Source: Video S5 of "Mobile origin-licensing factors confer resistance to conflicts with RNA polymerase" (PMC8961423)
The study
The authors rebuild origin licensing from purified budding yeast proteins on single DNA molecules and use TIRF microscopy to film encounters between licensing factors and a transcribing RNA polymerase. There are no cells.

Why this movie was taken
It belongs to the experiments with ORC (origin recognition complex) alone, without Cdc6 or the MCM helicase, in ATP. A DNA of about 21 kb, fixed to the glass at one end and stretched by buffer flow, carries a T7 promoter upstream of the yeast origin ARS1. T7 RNA polymerase (RNAP) is first stalled near the promoter by leaving out UTP; UTP is then flowed in and imaging starts immediately. Three panels: RNAP (amber), fluorescent ORC (green, LD555), and merge. The DNA is not shown. The long axis of the panels appears to be the flow direction. The printed clock runs from 0 to 489.5 s over 90 frames, about 5.5 s apart. No scale bar.

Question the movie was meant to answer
Where are RNAP and ORC over time on the DNA, and what happens to each if they meet?

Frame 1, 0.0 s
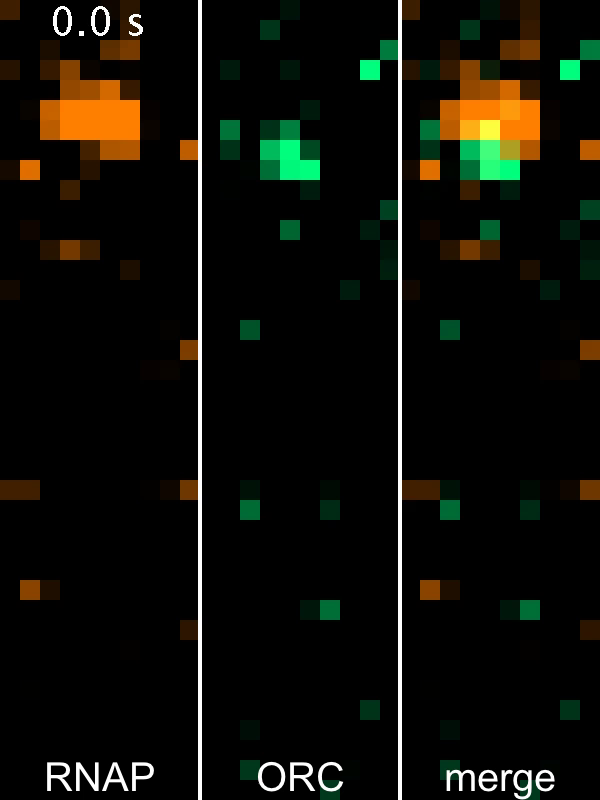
A single DNA molecule carries two proteins that are about to share one track. ORC, a six-subunit ATPase, binds yeast origins by gripping the ARS consensus sequence and bending the DNA; in cells it then works with Cdc6 to recruit MCM helicases. T7 RNAP is a single-subunit motor that, once in elongation, moves one way along its template, powered by nucleotide incorporation. Without UTP it halts soon after initiation but keeps hold of the DNA and its short transcript. Restoring UTP should release it toward ARS1, testing whether origin-bound ORC blocks the polymerase, is ejected, is bypassed or is pushed. Cdc6 and MCM are absent, so any response belongs to ORC itself.

At time zero the RNAP is still close to where it stalled, and ORC already sits just beyond it along the flow axis, the order expected for a promoter upstream of ARS1. Their spots are offset but partly overlap; at this optical resolution, that means proximity, not contact. ORC is probably on ARS1, but with the DNA unseen, nonspecific binding nearby is possible. No comparable signal lies farther along the axis, leaving a stretch where later movement would be easy to see. One frame cannot show whether transcription has resumed.

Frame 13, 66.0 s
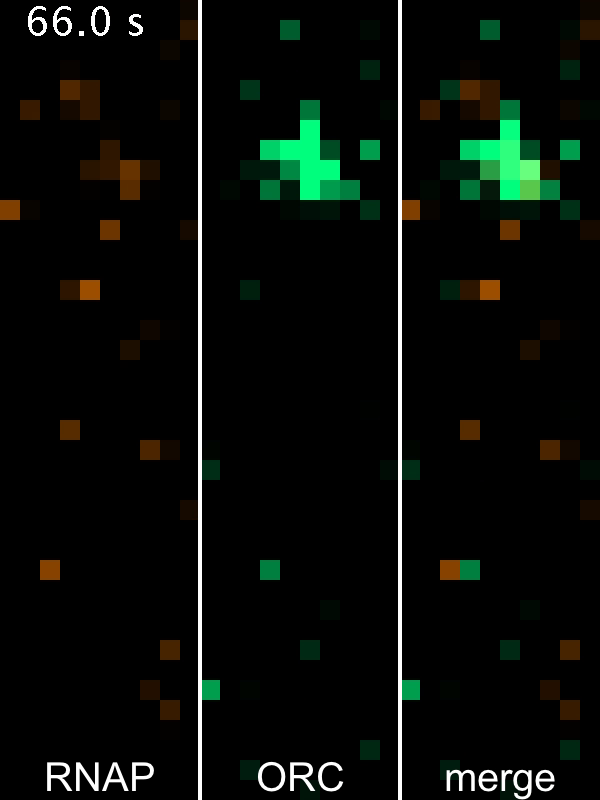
RNAP has probably resumed transcription and run into ORC, and may already be edging past it. For about the first 22 s it stays near its stall site, plausibly while UTP exchanges into the flow cell and the paused complex restarts. Its signal then moves steadily toward ORC, largely overlaps it by 44 s and is centred on it at 49.5 s. At 55 and 60.5 s its centre lies slightly on the far side of ORC. That offset is below the optical resolution, so it suggests passage without showing it, and overlap still does not prove contact.

ORC remains bound with no resolved displacement, so the arriving polymerase has neither ejected it nor carried it along within this window. A push shorter than the optical resolution would be missed.

RNAP varies in brightness throughout: it dims at 33 s, is strong at 44 s, weak at 55 s, clear again at 60.5 s and very faint, but still above background, at 66 s. Such reversals argue for dye blinking or movement within the evanescent field. They give no sign that the polymerase was released when it met ORC.

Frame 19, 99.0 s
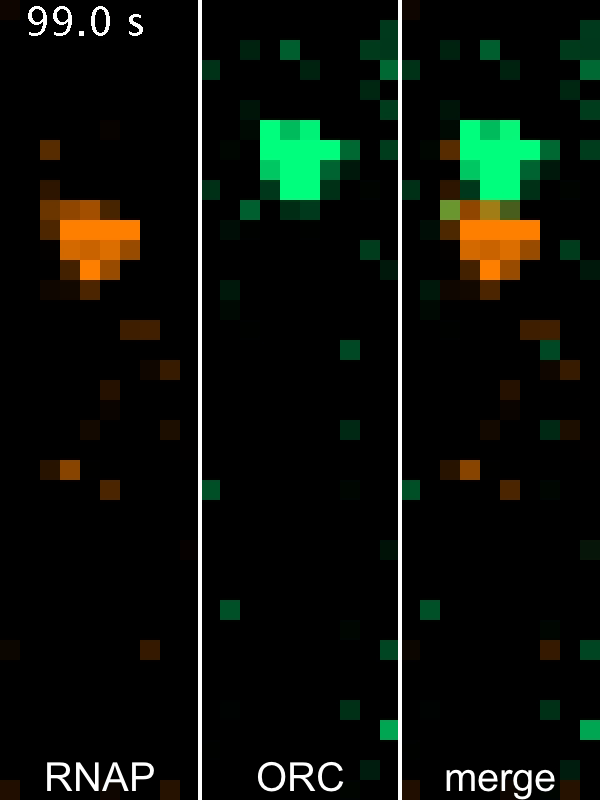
RNAP appears to have passed ORC and kept transcribing, leaving ORC behind on the DNA. RNAP is bright again at 71.5 s, already centred slightly beyond ORC. It lingers there until about 88 s, then moves on, so that by 99 s the two signals are nearly separate, with RNAP on the side away from its stall site. ORC stays where it was, which argues against sustained pushing or permanent ejection and favours bypass.

The bypass itself is unresolved, because the two spots overlap throughout the crossing and RNAP's brightness fluctuates. ORC probably loosened or rearranged its grip while keeping some DNA contact, or let go briefly and was recaptured; phage RNA polymerases are known to pass nucleosomes with the histones retained by transfer. ORC nearly vanishes at 77 s but is back in place at 82.5 s, more likely a blink than exchange. ORC stuck to the glass cannot be excluded. A second RNAP is less likely, because the signal that emerges beyond ORC continues the path of the one that approached it.

RNAP's recovery makes bleaching or release an unlikely explanation for its earlier fading.

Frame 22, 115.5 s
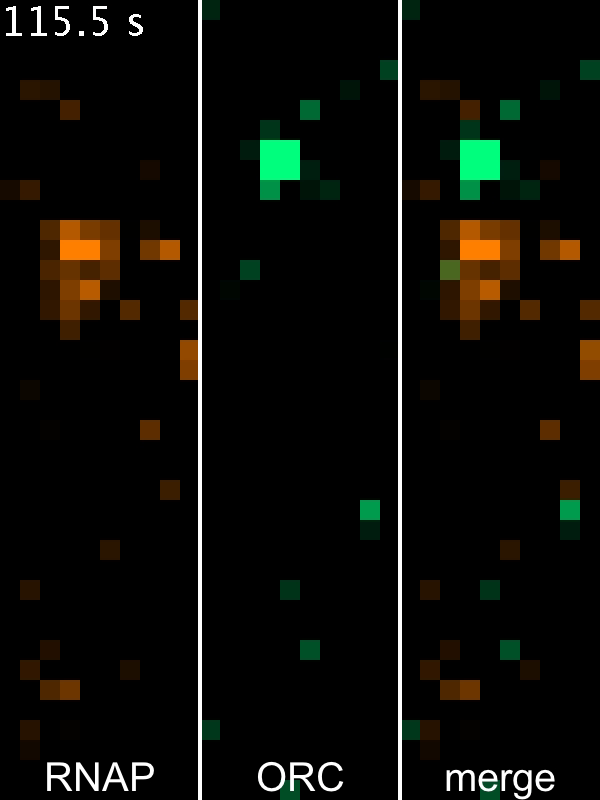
RNAP is now resolved from ORC on the far side, which strengthens the bypass reading. By 110 s a dark gap separates them, and at 115.5 s RNAP's signal extends farther from ORC, its centre about a pixel beyond where it was at 99 s. That step alone is within the jitter of a flow-stretched DNA, but it continues the earlier trend, as expected of a polymerase still elongating. The stretched spot could reflect movement during the exposure or DNA fluctuation.

ORC does not follow, so RNAP is not carrying it along. ORC looks weaker than at 99 s but keeps its place, and its brightness has varied before, so this is no evidence of dissociation. Whether it is still gripping ARS1 or has been re-seated nearby cannot be resolved.

RNAP fades at 104.5 s and recovers in the same place, again more like dye or DNA-height fluctuation than release. No RNAP remains at the stall site, which fits one polymerase having made the crossing.

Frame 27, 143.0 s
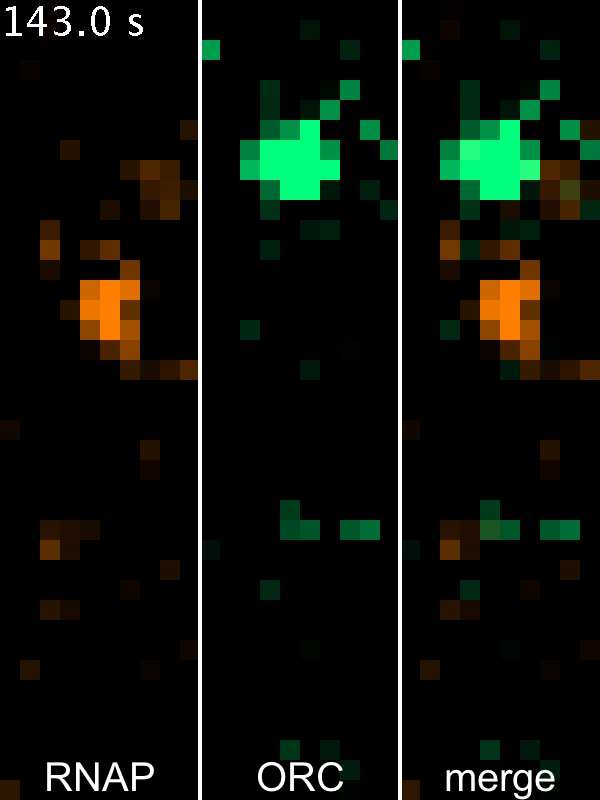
RNAP keeps transcribing away from ORC, and the movement now clearly exceeds frame-to-frame jitter. From 121 s its centre advances in nearly every frame, ending nearly three pixels beyond its 115.5 s position, while ORC stays within about a pixel of its original place. The steady one-way progress is what a nucleotide-driven motor should produce and argues against RNAP diffusing along the DNA. A change in DNA stretch would move RNAP more than ORC if RNAP is nearer the free end, so the sustained trend is better evidence for transcription than ORC's stillness alone. Flow-driven drift of a non-transcribing RNAP is less likely but not excluded.

ORC survives the passage for tens of seconds, so the encounter has not left it with a grip that fails at once. It dims at 137.5 s but is bright again at 143 s in the same place, so the fading at 115.5 s was not the start of dissociation. The brightening probably reflects dye or DNA-height fluctuation; these frames cannot show whether another ORC joined.

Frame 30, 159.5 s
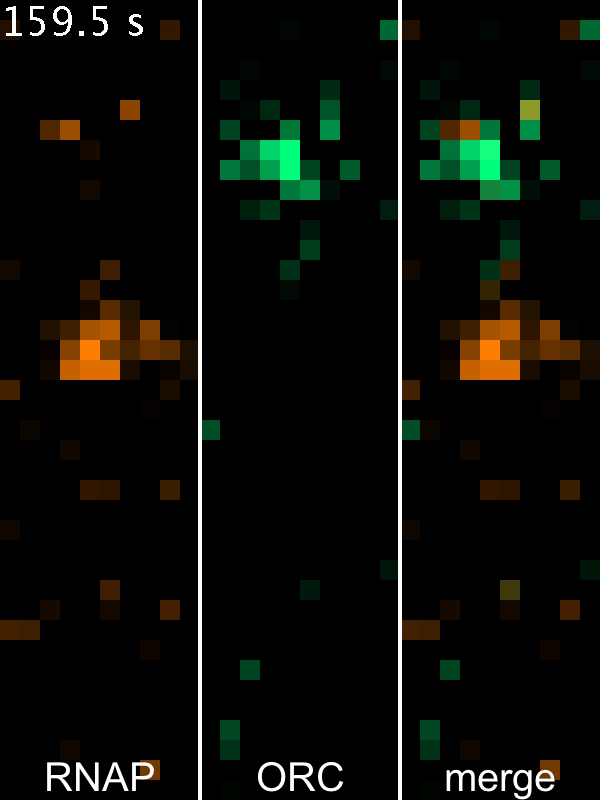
RNAP keeps extending its lead over ORC, but this stretch looks uneven: it stays within about a pixel of its 143 s position through 154 s, then lies nearly two pixels farther on at 159.5 s. T7 RNAP may have paused and then resumed elongation. However, a thermally fluctuating DNA could also hide steady progress and exaggerate the last step, so one late displacement does not establish a pause. ORC holds its place throughout, so most of the widening gap comes from RNAP's movement.

ORC's signal drops at 148.5 s, recovers at 154 s and weakens again at 159.5 s, all in one place. Such repeated reversal fits fluctuating emission or DNA height better than loss of the protein, so ORC has probably stayed bound behind the departing polymerase.

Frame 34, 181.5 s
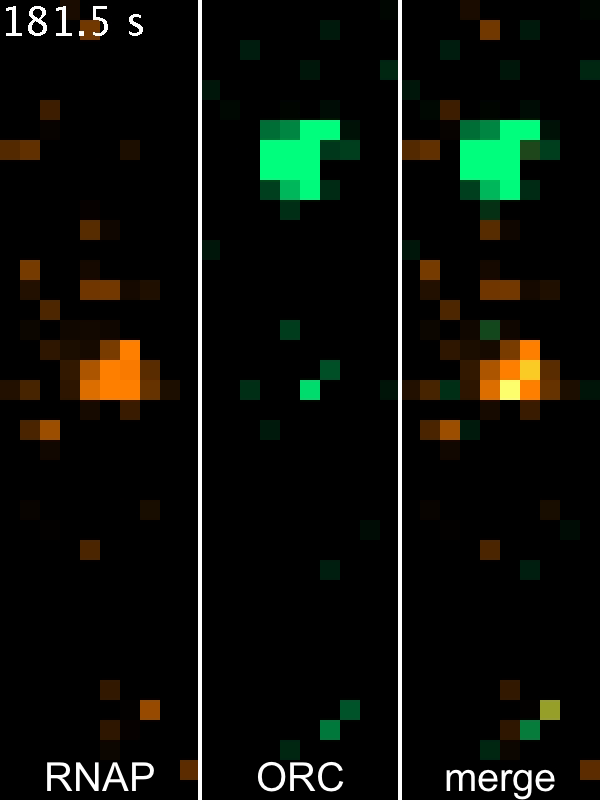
RNAP continues to elongate away from ORC, still unevenly at this resolution. It holds the position reached at 159.5 s through 170.5 s, so that late step was not just a momentary swing of the DNA. Its centre then moves roughly a pixel farther by 176 s and stays at or slightly beyond that point at 181.5 s. Short pauses between bursts of nucleotide addition would produce this pattern, but continuous transcription on a fluctuating DNA could look the same, so the forward trend is firmer than the pauses.

ORC stays at its original site, recovering from its 159.5 s dimming and again after a weaker frame at 176 s, which further supports continued binding behind the polymerase. At 181.5 s a small ORC-channel speck coincides with bright RNAP. Lasting one frame and little larger than background specks, it is more likely noise or spectral leakage than an ORC travelling with RNAP.

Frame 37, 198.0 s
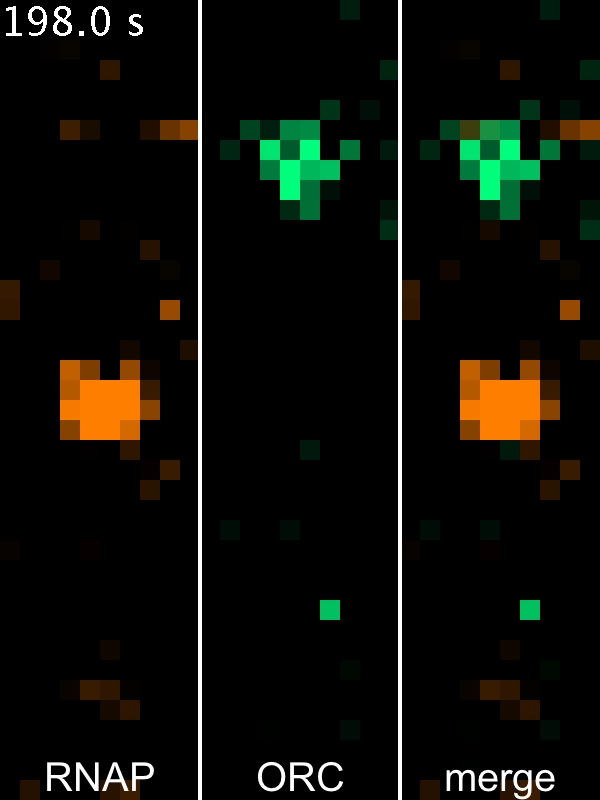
RNAP is still transcribing away from ORC, adding roughly another pixel to its lead. It stays near its 181.5 s position at 187 s, dimmer, then shows a signal drawn out along the flow axis at 192.5 s and is bright and compact at much the same advanced position at 198 s. The advance therefore persists for two frames, although one interval remains close to the jitter, and ORC's signal leans slightly the same way at 198 s, so DNA motion may contribute a little.

ORC remains at its original site, dimming at 187 s, recovering at 192.5 s and weakening again at 198 s. It has now held on for about 100 s since the two proteins separated, so the encounter apparently left it a durable hold on the DNA, though whether on ARS1 itself is unresolved.

The ORC-channel speck seen on RNAP at 181.5 s does not return, even with RNAP bright at 198 s. That makes background noise likelier than leakage and gives no support to an ORC carried along by the polymerase.

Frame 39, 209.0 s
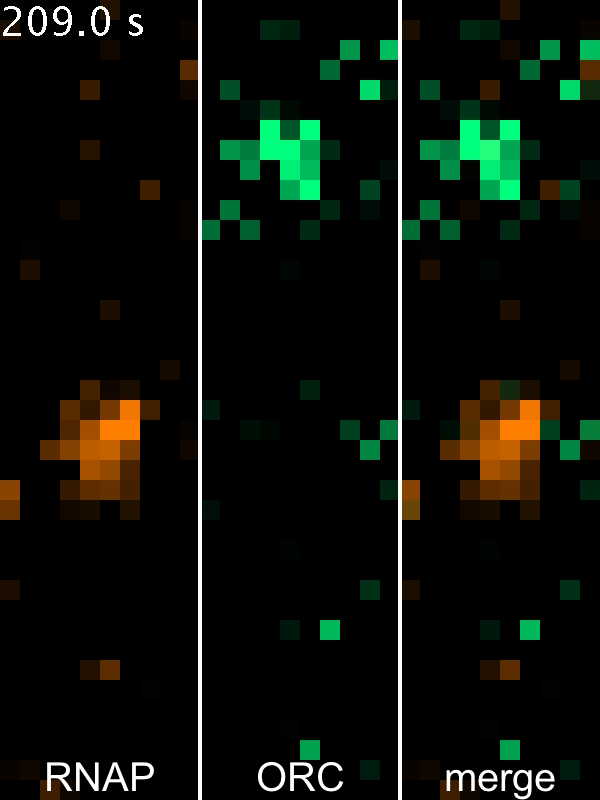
RNAP is probably still transcribing away from ORC: its centre moves only slightly by 203.5 s, then lies about one and a half pixels beyond its 198 s position at 209 s. ORC does not shift with it, so the gap, now roughly 14 pixels, again widens mainly through RNAP's movement. The last signal is dimmer and drawn out along the flow axis, which could mean movement during the exposure or a swing of the DNA, so the exact size of this step is uncertain. The long one-way run since the crossing shows that passing ORC did not end the polymerase's processive elongation.

ORC stays at its original site in all three frames without the deep dimming seen earlier, so its binding still looks stable behind RNAP. A faint RNAP-channel speck beside ORC at 203.5 s is gone by 209 s, giving no good evidence of a second polymerase arriving there.

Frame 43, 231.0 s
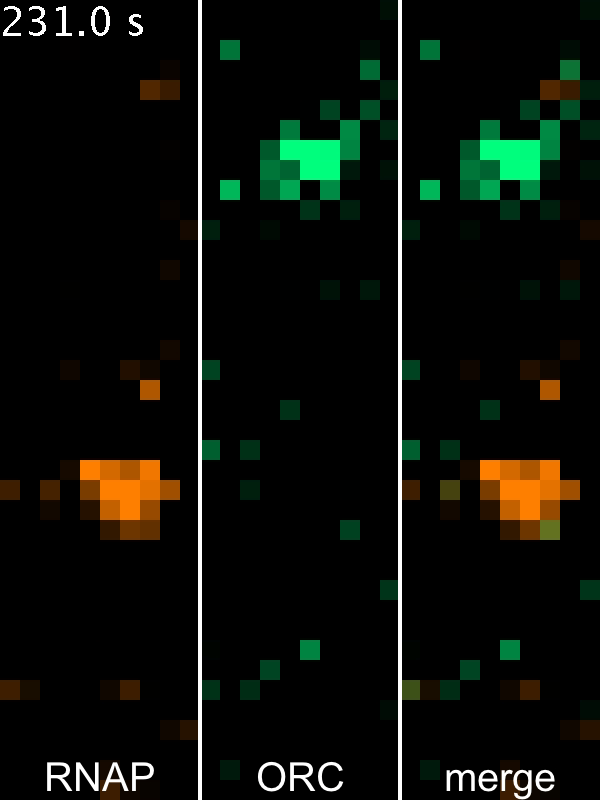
RNAP is still transcribing away from ORC, and this stretch is among the clearer runs so far. At 214.5 s its compact signal sits slightly behind the 209 s position, then moves forward in each of the next three frames, for a total of nearly three pixels by 231 s. The large step reported at 209 s was therefore probably exaggerated by DNA motion or the drawn-out signal. The run looks faster than the average since the crossing, but over so few frames a pause ending and a rebound in DNA stretch are hard to tell apart. The gap to ORC is now about 16 to 17 pixels.

ORC stays within a fraction of a pixel of its site and remains clearly visible in every frame, so the widening gap again comes from RNAP. Its hold on the DNA has now lasted more than two minutes since the separation. A faint RNAP-channel speck overlaps ORC at 225.5 s but is not there at 231 s, so a second polymerase is not supported.

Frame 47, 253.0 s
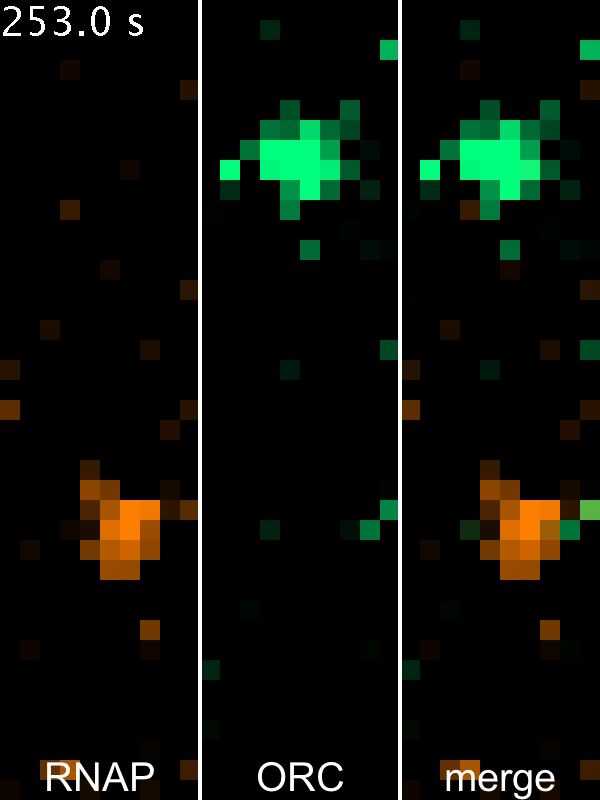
RNAP keeps elongating past ORC, with no pause that stands out from jitter. It stays close to its 231 s position at 236.5 s, edges forward by a little under a pixel through 247.5 s, then lies roughly a pixel farther on at 253 s, widening the gap to ORC to about 18 pixels. Measured from 209 s, the gap has grown by about 0.1 pixel per second, close to the average since the crossing. The faster run up to 231 s was therefore probably DNA fluctuation or normal variation in elongation rate, not a lasting acceleration. Nothing suggests that the polymerase has terminated or run off the DNA end.

ORC stays at its original site. Its signal breaks up at 242 s, is compact at 247.5 s and is broad and bright at 253 s, a reversal like earlier ones that gives no good evidence of loss or of a second ORC binding. A one-pixel ORC-channel speck on RNAP at 247.5 s does not persist there, so transport of ORC by RNAP remains unsupported.

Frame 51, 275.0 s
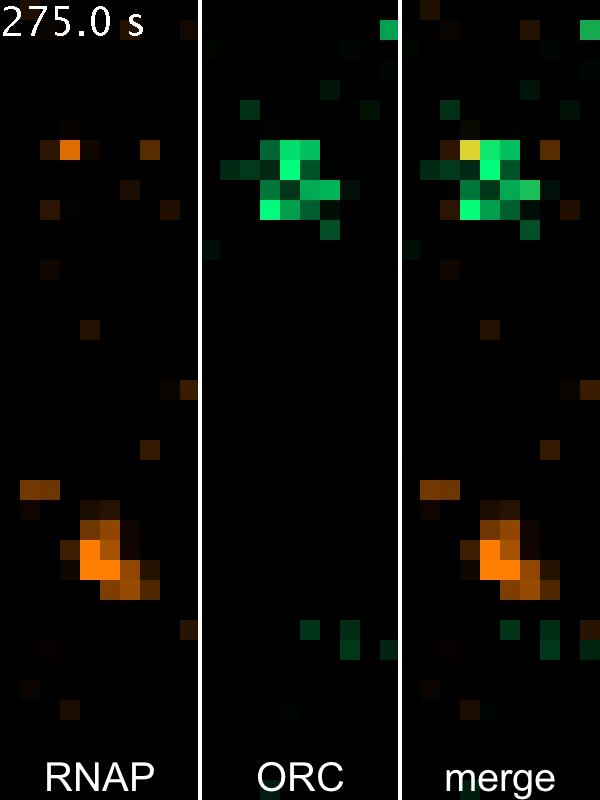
RNAP is still elongating away from ORC, at a modest pace. It holds its place through 258.5 s, moves forward by about one and a half pixels by 269.5 s, and is still there, dimmer and more drawn out, at 275 s. The gap to ORC is now about 19 pixels. The slight narrowing in the last frame comes from ORC's patchy signal leaning the same way by under a pixel, so it is more likely DNA motion or poor localisation of a dim spot than RNAP backing up or ORC sliding. T7 RNAP is known to clamp tightly around its template and RNA–DNA hybrid after promoter escape; that this one has kept going so long suggests that passing ORC left this clamp working.

ORC dims at 264 s, recovers fully at 269.5 s and weakens again at 275 s, still at its original site, so it has probably stayed bound. Isolated specks of one protein's signal on the other shift or vanish between frames, giving no support for a second RNAP or carried ORC.

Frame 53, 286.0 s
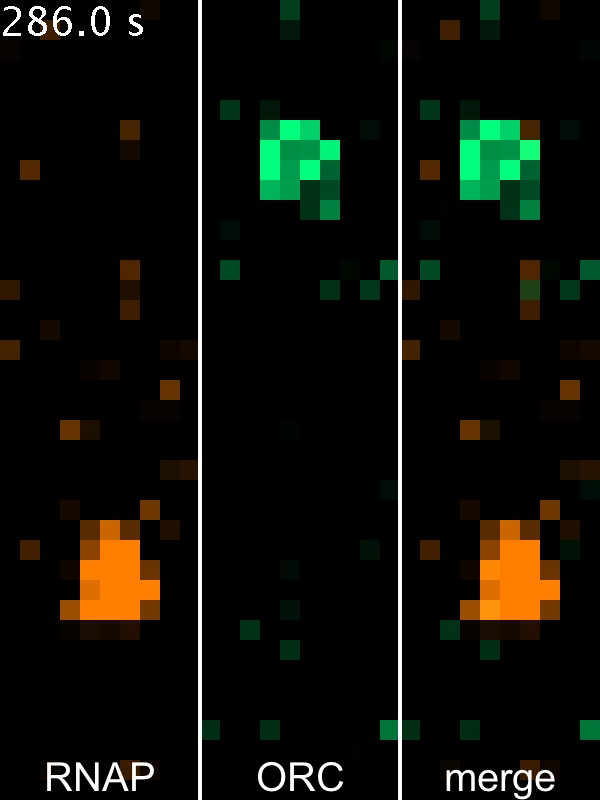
RNAP is probably still elongating away from ORC, at about its usual pace. Its centre lies roughly half a pixel farther on at 280.5 s and slightly beyond that at 286 s. Each step is within jitter, but together they continue the long one-way trend. RNAP also regains a strong signal after its dim, drawn-out frame at 275 s, so that dimming was not the start of release from the template.

ORC is bright again at 280.5 s and back at its original site, just under a pixel from its apparent 275 s position, and it stays there at 286 s, somewhat patchier. This supports reading the earlier lean as DNA motion or poor localisation rather than ORC sliding after the polymerase. The gap is now about 20 to 21 pixels, though part of the gain since 275 s is ORC's return rather than transcription. The RNAP-channel speck on ORC at 275 s is gone, so nothing indicates a second polymerase arriving.

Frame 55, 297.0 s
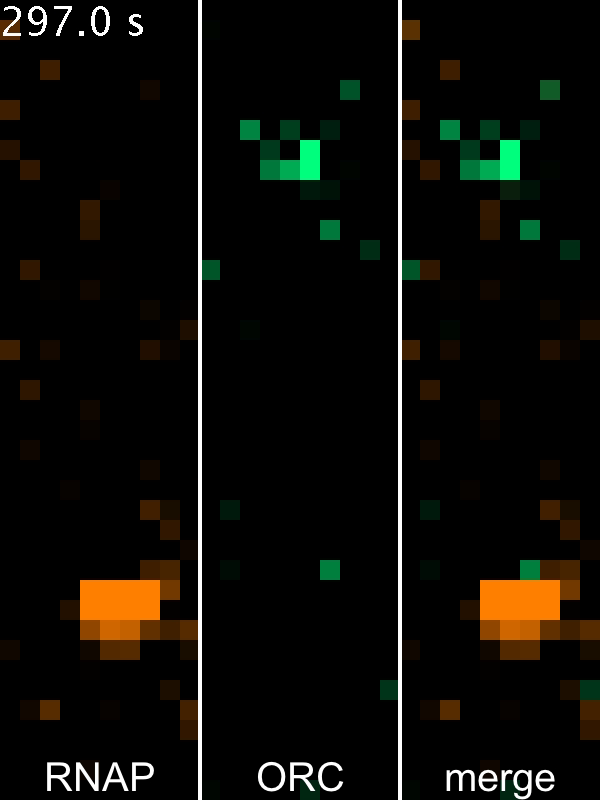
RNAP continues to elongate away from ORC. Its centre moves forward by roughly half a pixel by 291.5 s and by a little more again at 297 s, when its signal is bright and compact. Each step alone is within jitter, but together they add about a pixel or slightly more and widen the gap to ORC to about 22 pixels. With ORC staying in place, this gain comes from RNAP itself, unlike part of the previous one. The polymerase therefore still shows no sign of terminating or running off the DNA end.

ORC remains at its original site but weakens over both frames, leaving a small, patchy signal at 297 s. RNAP stays bright at that moment, so a change in illumination or lifting of the whole DNA is unlikely; dye fluctuation or local DNA motion is more plausible. Earlier dimmings reversed, so this one is not yet evidence of dissociation. An isolated ORC-channel speck at RNAP's edge does not establish carried ORC.

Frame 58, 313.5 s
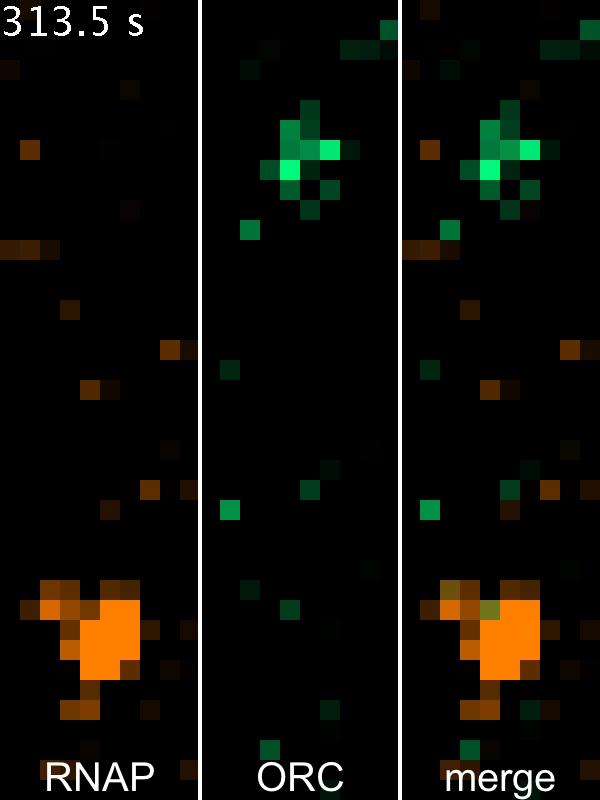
RNAP keeps transcribing away from ORC, in one of the smoother stretches since the crossing. Its centre moves forward by about half a pixel in each of the three intervals, roughly one and a half pixels in all, and the gap to ORC grows to about 24 pixels. No single step beats the jitter, but the matching steps suggest near-continuous nucleotide addition at about the usual 0.1 pixel per second, with no pause evident. RNAP stays bright throughout, so there is still no sign of termination or run-off.

ORC brightens strongly at 302.5 s, so its weakening at 297 s was not dissociation. It dims again by 313.5 s, in the same place. ORC has now outlasted its separation from RNAP by about 200 s. Bound ATP is known to stabilise ORC on origin DNA, which could help explain this, though binding at ARS1 itself is still unproven. The scattered ORC-channel specks on RNAP appear at different points and give no support for carried ORC.

